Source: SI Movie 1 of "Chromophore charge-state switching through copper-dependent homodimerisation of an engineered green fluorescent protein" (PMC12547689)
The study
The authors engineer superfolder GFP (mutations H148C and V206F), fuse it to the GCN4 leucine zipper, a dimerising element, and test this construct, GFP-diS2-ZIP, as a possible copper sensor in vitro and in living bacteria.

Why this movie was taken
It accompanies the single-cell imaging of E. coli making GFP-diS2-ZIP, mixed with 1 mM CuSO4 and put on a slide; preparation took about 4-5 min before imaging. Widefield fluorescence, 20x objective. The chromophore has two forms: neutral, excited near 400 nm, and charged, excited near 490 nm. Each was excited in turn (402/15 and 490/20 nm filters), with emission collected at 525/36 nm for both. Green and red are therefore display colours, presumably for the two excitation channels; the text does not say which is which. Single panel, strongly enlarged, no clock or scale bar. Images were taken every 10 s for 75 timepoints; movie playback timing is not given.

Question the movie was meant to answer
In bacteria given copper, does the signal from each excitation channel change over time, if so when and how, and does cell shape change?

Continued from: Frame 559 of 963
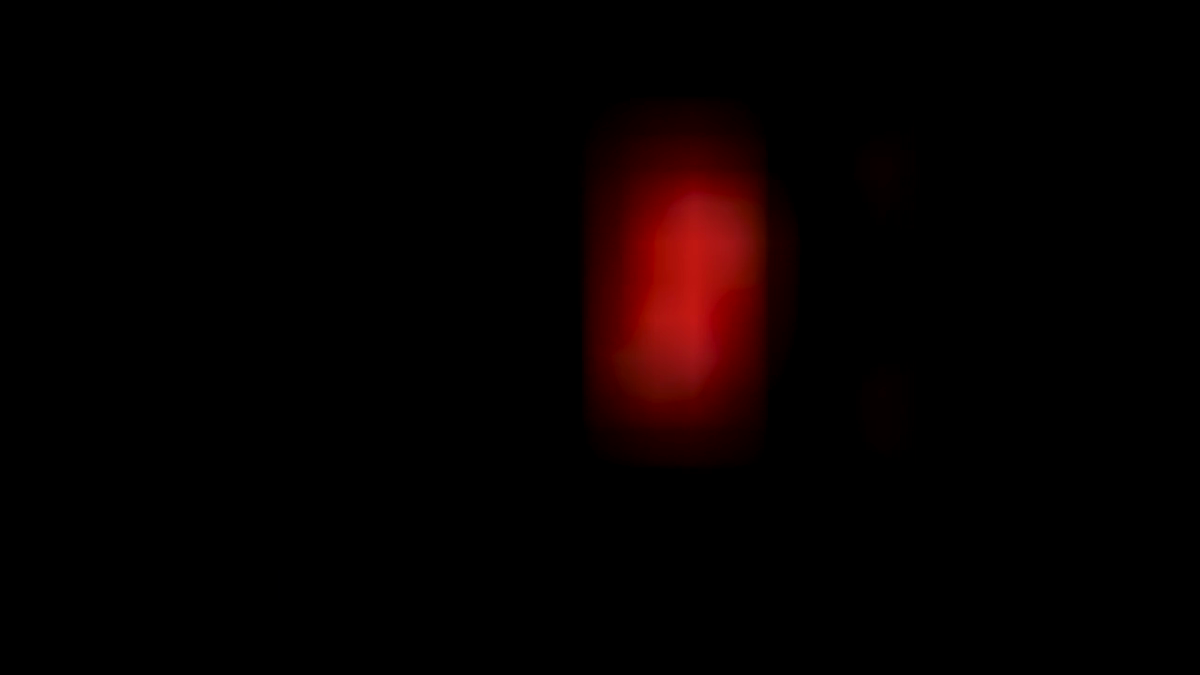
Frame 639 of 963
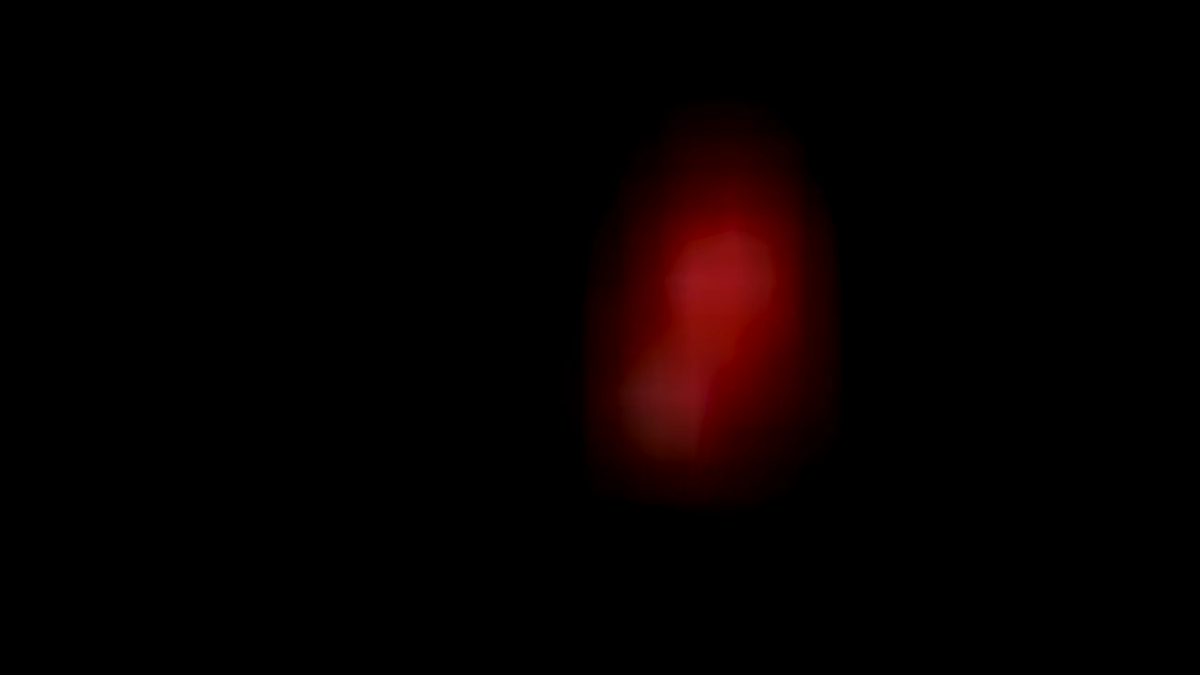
The charged chromophore pool has levelled off. Under 490 nm excitation (assumed, as the label is gone), summed light flickers by several per cent but ends about where it began. The core looks dimmer in the last exposure, yet the light has mostly spread into a wider, tilted body, so there is no clear decline.

If the clips share one time course, the neutral signal roughly halved again over this stretch without a matching charged gain. Conversion probably explains the earlier phase, but here some loss may offset it, perhaps copper quenching, bleaching or slow leakage. Alternatively, the remaining neutral chromophores were too few to add visibly to the charged signal on this display. The charged signal still retained argues against wholesale lysis.

The lower end dims most, leaving two unequal lobes. Soluble GFP would even out within about a second in one shared cytoplasm, so either that end tilts out of focus or the lobes are separate compartments, as in two cells or a late division. Overall length shows no clear change.

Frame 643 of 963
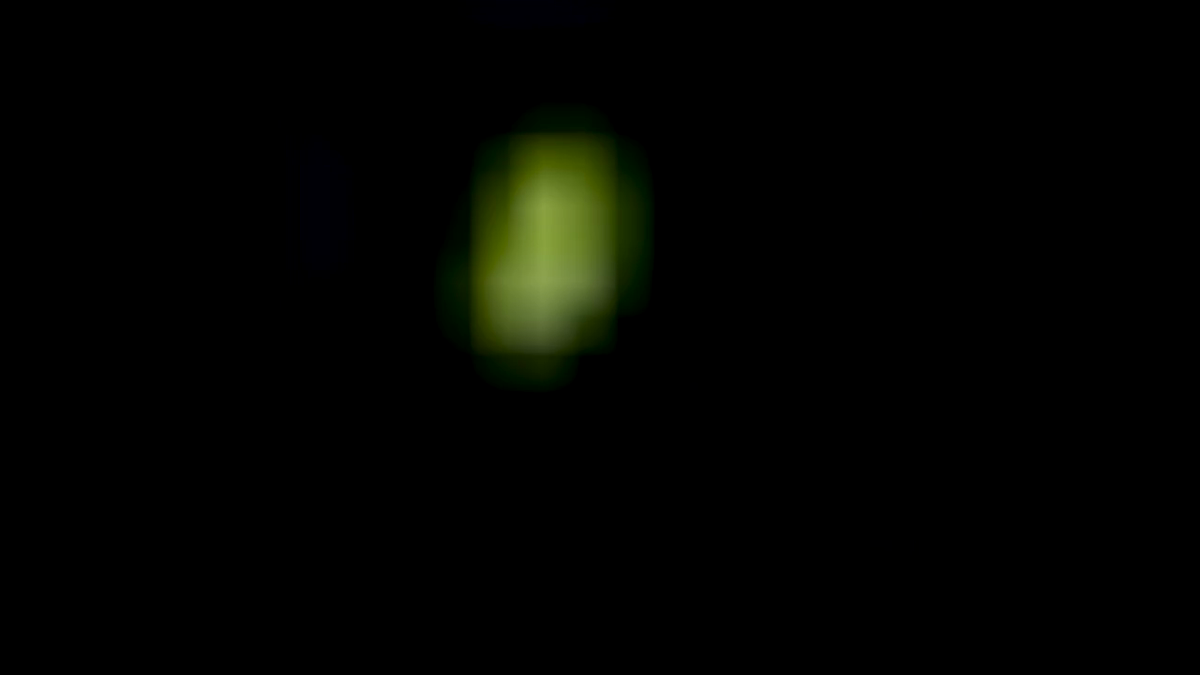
The bacterium is probably back at its early copper-exposed state, now with both chromophore forms shown together, so this abrupt change is a new clip and not a response. The charged signal was unchanged just before the cut. The first two clips ran for about the same number of frames and the cell now sits where it began in the first, which supports treating all three as one shared time course.

In this overlay the neutral form's light leads and the charged form adds a smaller but substantial share along the whole short rod. No label is readable yet, but the second signal is far too strong for a repeat of the opening 402 nm clip. It is also much stronger than the nearly blank start of the 490 nm clip, so the display scale has changed and that clip hid an early charged pool below its black level. Some reporter was therefore already in the charged form when imaging began, either at rest or after 4-5 minutes of copper. The smaller-looking body fits the new scale and is not shrinkage. Conversion predicts that the balance will swing further toward the charged form within this same body.

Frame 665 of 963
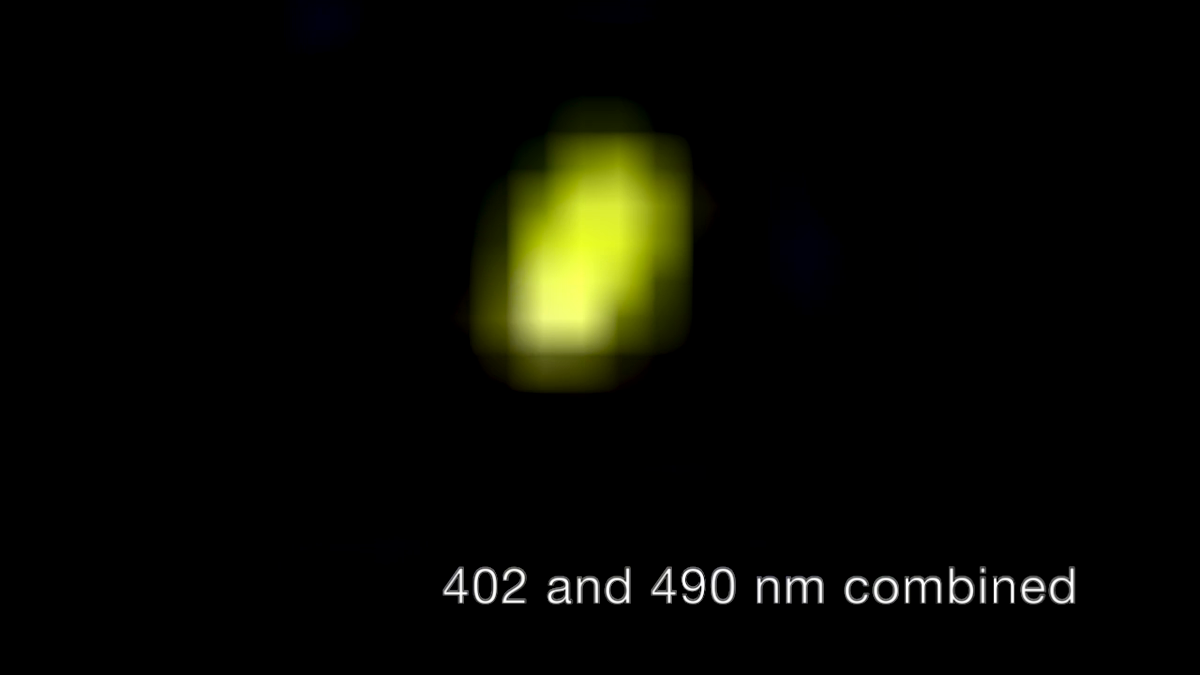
Both chromophore signals brighten steeply over about the first 50 seconds of imaging, and the balance between them shifts within this cell. Each roughly doubles or more, repeating the early rise seen in both single clips. A rise in both at once is not an exchange of forms, and the cell settling into focus is the simplest shared cause.

On top of that, the 490 nm signal, identified by matching the labelled clips, gains on the 402 nm signal across the whole rod, including its dim margin, where display saturation cannot explain it. A tilting cell or a common brightening would not readily change the ratio either. The charged form therefore seems to accumulate from the start, as though some copper already reaches the cysteines while export and thiols hold back the rest. Such an early start also keeps photoconversion by the 402 nm light as a rival.

The cell rocks and sometimes looks unevenly lobed, without clear lengthening or rounding.

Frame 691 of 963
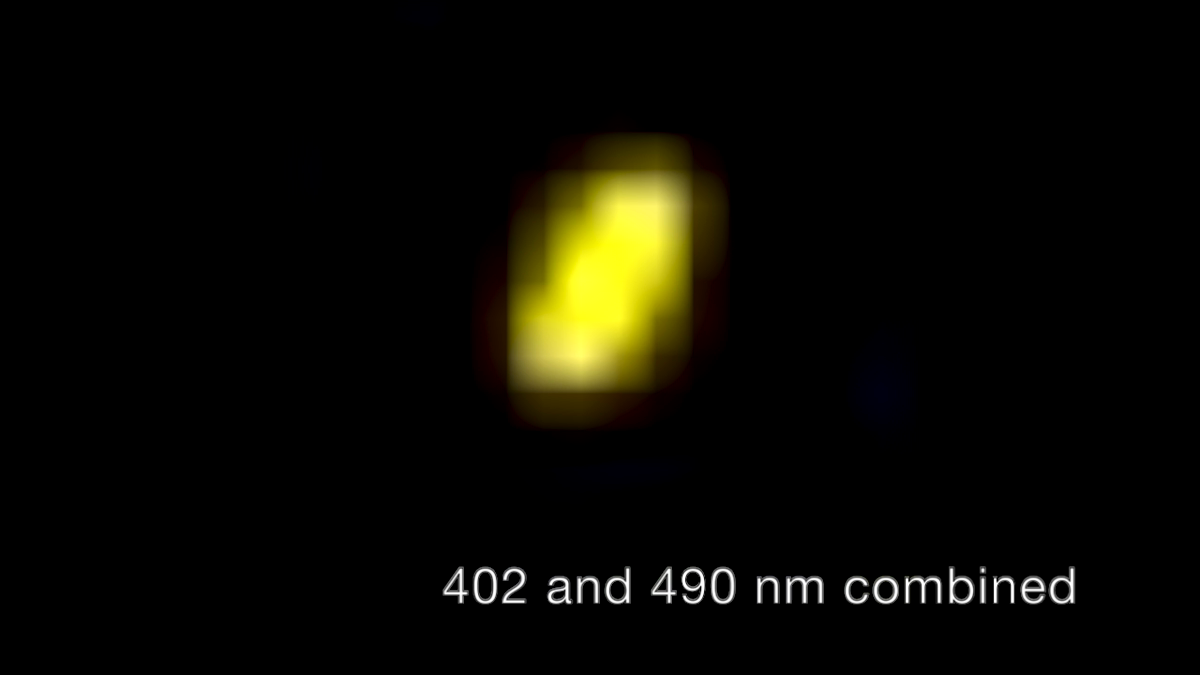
The chromophore balance keeps moving in the same direction across the whole cell, so the early shift continues through most of the second minute of imaging. The 490 nm signal gains by about a quarter while the 402 nm signal barely grows and reaches its peak. With small setbacks, the charged form's light comes to slightly exceed the neutral form's in the dim margin on both sides of the rod. Movement between the two exposures would favour one side, and saturation in the core cannot explain the dim edges.

At the matching stage the labelled clips show the same pattern: the 402 nm signal levelled off near its peak while the 490 nm signal climbed. The charged form thus builds gradually from early on. Slow copper arrival at the paired cysteines, against export and thiol buffering, would fit, but so would photoconversion by repeated 402 nm light.

The rod swings upright and then tilts again at much the same length, as a loosely held cell would. Both ends retain signal, so there is no sign of lysis or reshaping.

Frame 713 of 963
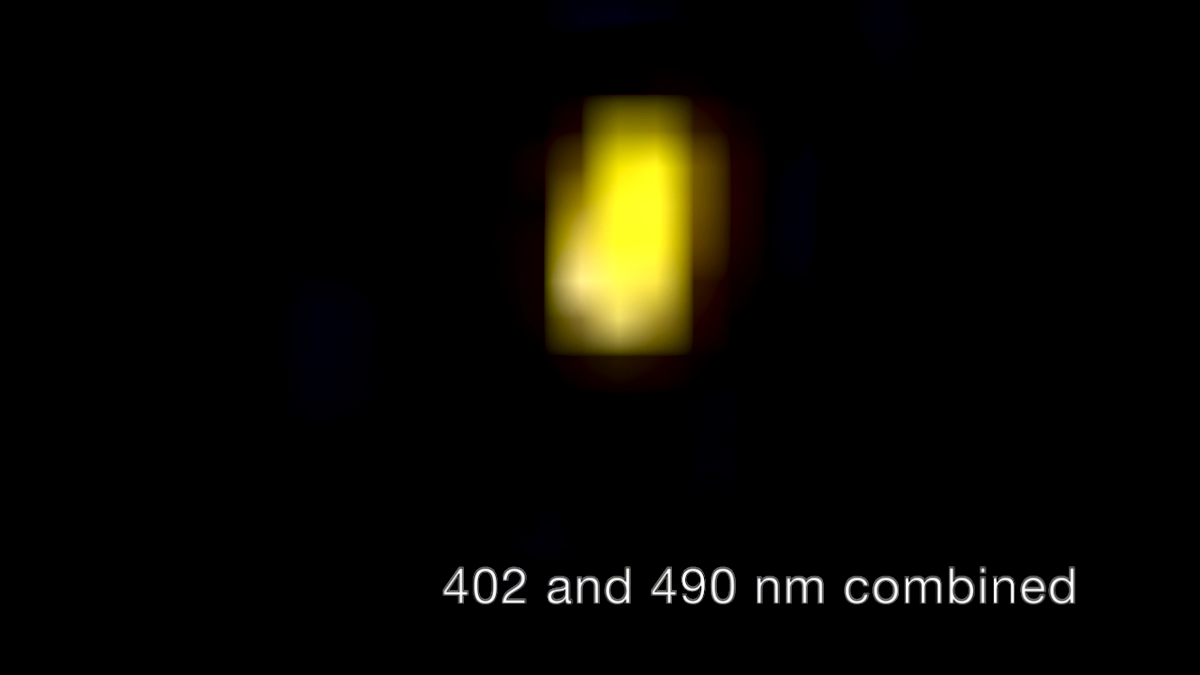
The chromophore balance still moves toward the charged form, though the swing is easy to miss in the bright core. The 402 nm signal has passed its peak and ends almost a tenth lower, in the third minute of imaging, while the 490 nm signal looks flat because its core is saturated. In the unsaturated margin the balance drifts a little further toward the charged form. At the matching stage the labelled 490 nm clip, which was not saturated, rose by more than half and the 402 nm clip began its fall. So this is probably the start of visible exchange between forms, not a pause, with copper already outpacing export and thiol buffering to some degree. Photoconversion fits equally well.

Near the end of the interval, one channel briefly leads at one pole and the other at the opposite pole, and then the pattern largely relaxes. The cell probably moved between the paired exposures, because soluble reporter would mix too quickly to sustain such a gradient in one cytoplasm. The rod tilts and straightens without lasting change in length.

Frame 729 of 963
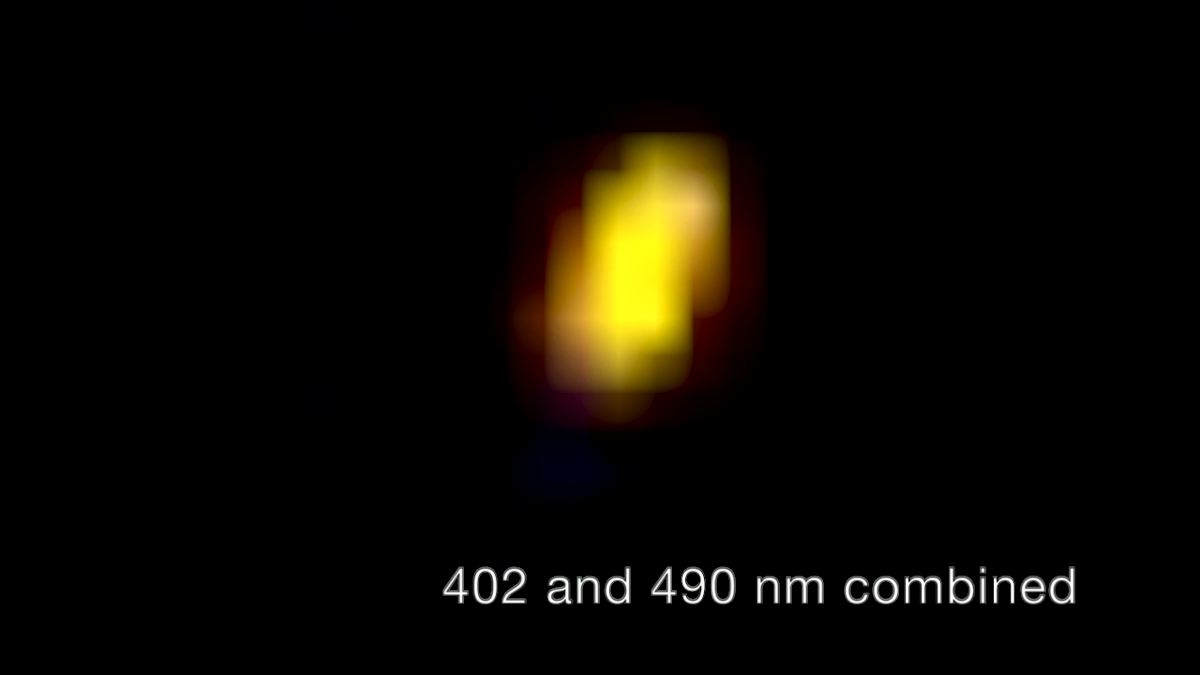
The chromophore balance shifts further toward the charged form over about four exposures, in the fourth minute of imaging. Both sides of the balance move: the 402 nm light summed over the cell falls by several per cent while the 490 nm light gains about a tenth. In the last steps the charged form outweighs the neutral along both flanks and in a wider faint fringe. A cell slipping sideways between paired exposures would favour one flank, so displacement alone is a poor explanation. The core is saturated, so the charged gain is probably larger than it looks, as in the labelled 490 nm clip at the matching stage.

Opposite movement of the two signals fits neutral chromophores becoming charged, with copper reaching the paired cysteines faster than export and thiol buffering can remove it. The last exposure carries much of the visible shift, so tilt or focus could contribute to its size as the rod leans and its core narrows.

A weak third signal jumps from one pole to the other. Its source is not given, so it does not show reporter relocating. Similar cell length and signal in both ends argue against reshaping or lysis.

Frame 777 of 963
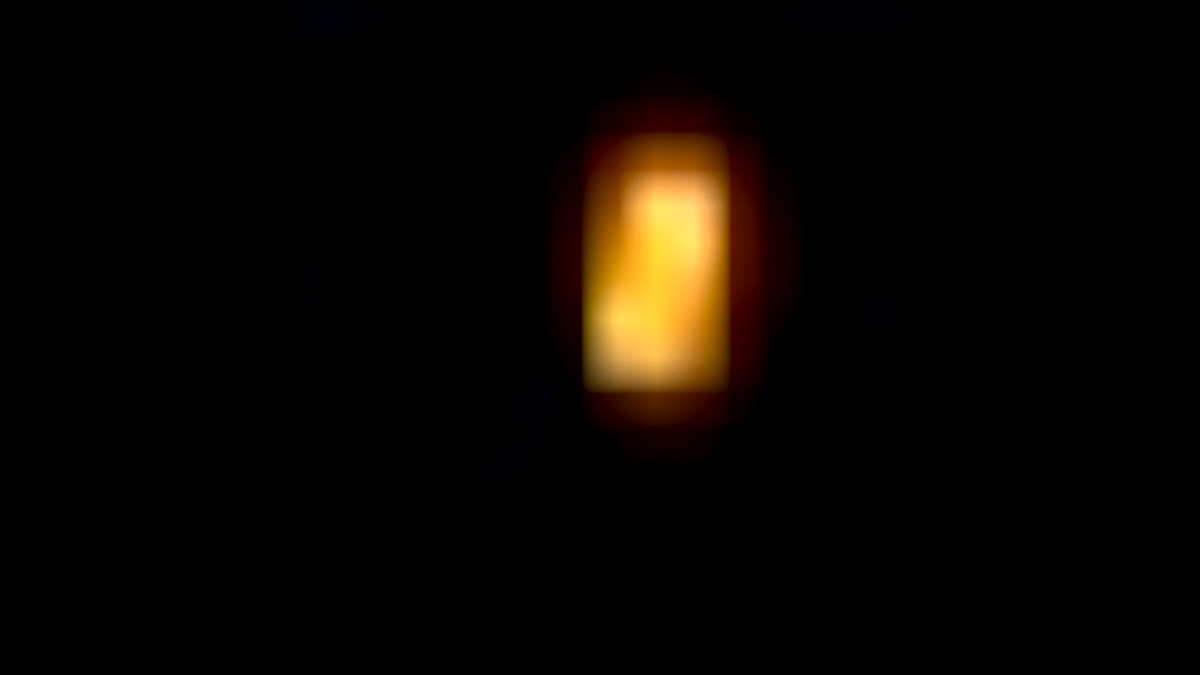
The chromophore balance keeps tipping from the neutral toward the charged form, unevenly, from the fourth minute to just past the fifth minute of imaging. Exposure by exposure it shifts, partly reverts and shifts again, but the trend holds: the 402 nm light summed over the cell ends about an eighth lower, while the 490 nm light is slightly higher despite its saturated core. In the last exposure the 402 nm signal drops in the core along the whole rod while the other stays strong. The neutral pool itself is therefore shrinking, not merely being outshone, as in the separate 402 nm clip at the matching stage, while the 490 nm clip was rising.

Conversion to the charged form gains support, probably as copper outpaces export and thiol buffering. Cytoplasmic alkalinisation and photoconversion remain possible. Tilt or focus alone should dim both channels, although movement between the paired exposures probably causes the reversals.

The rod keeps a similar length as it rocks and ends upright, with no sign of reshaping or lysis.

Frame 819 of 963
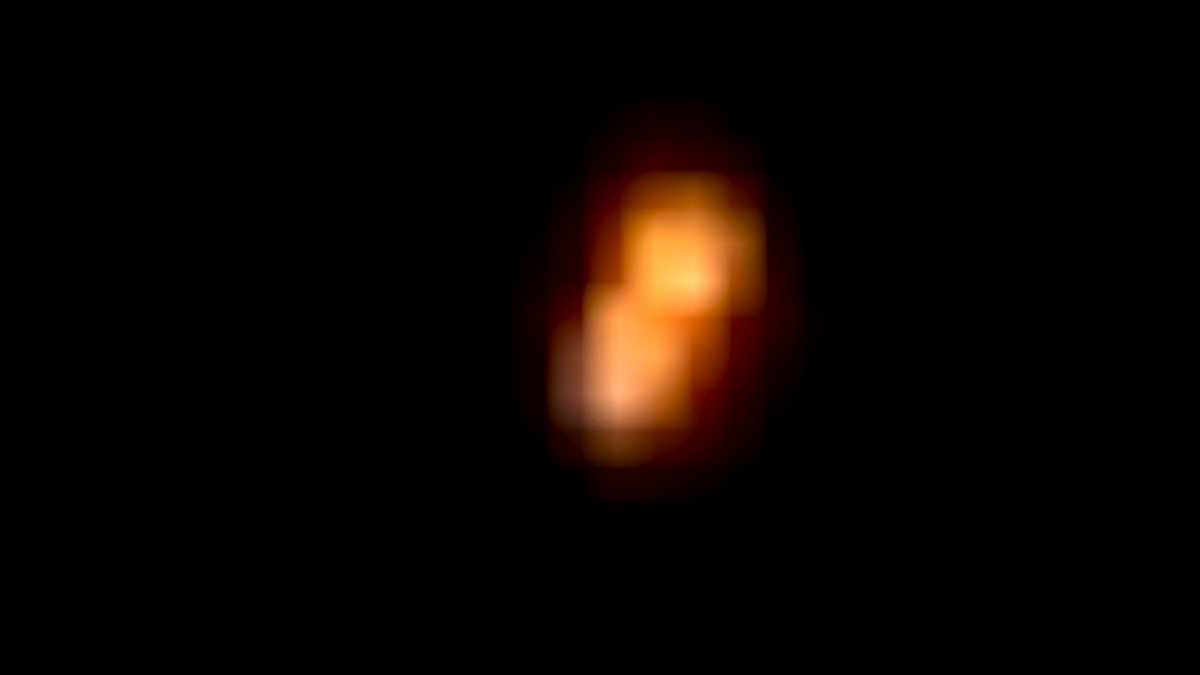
The cell's neutral chromophore pool continues its decline, in about the sixth and seventh minutes of imaging. The core first looks as if the balance swings back, but the 402 nm light summed over the cell barely recovers for one exposure and then keeps falling, ending about a sixth lower. Both lobes lose signal while the 490 nm signal stays strong. The separate clips at the matching stage showed the neutral signal falling and the charged one high and still creeping up.

Leakage or general quenching should weaken both signals, so conversion still fits best, probably driven by copper reaching the paired cysteines. Photoconversion and a pH rise remain open.

A waist appears and the body ends as two offset lobes, as at similar stages of the other clips. Two touching cells or a late division therefore become more plausible, though tilt could contribute. Overall length barely changes, and neither lobe empties.

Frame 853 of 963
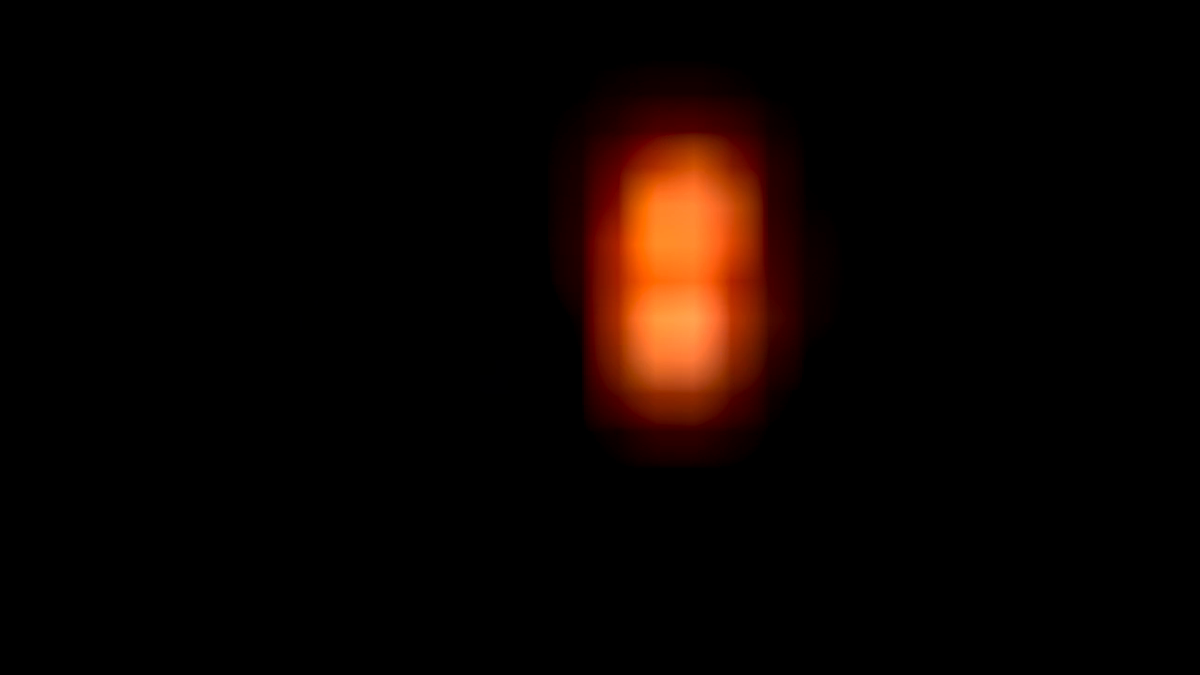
The neutral chromophore pool keeps shrinking throughout the cell, in about the eighth minute of imaging. The 402 nm signal weakens with only small rebounds and ends about a quarter lower along the whole body, while the 490 nm signal stays strong, though display saturation could hide small changes in it.

Small ions and soluble protein cross a bacterium in about a second or less (GFP diffuses at 3-14 µm²/s in *E. coli*, PMC3182251), so a fall lasting minutes is not limited by diffusion inside the cell. It is probably paced by copper entry, exhaustion of thiol buffering or the reaction at the cysteines, or by the dose of light if photoconversion contributes. The graded loss suggests reporter pairs converting progressively. A pH rise remains open.

A faint waist persists, but the lobe keeping more neutral signal switches from one end to the other, so tilt or movement between exposures explains that difference better than unequal copper loads. If these are two cells, they respond nearly together. The body swings upright at similar length, with no sign of reshaping or lysis.

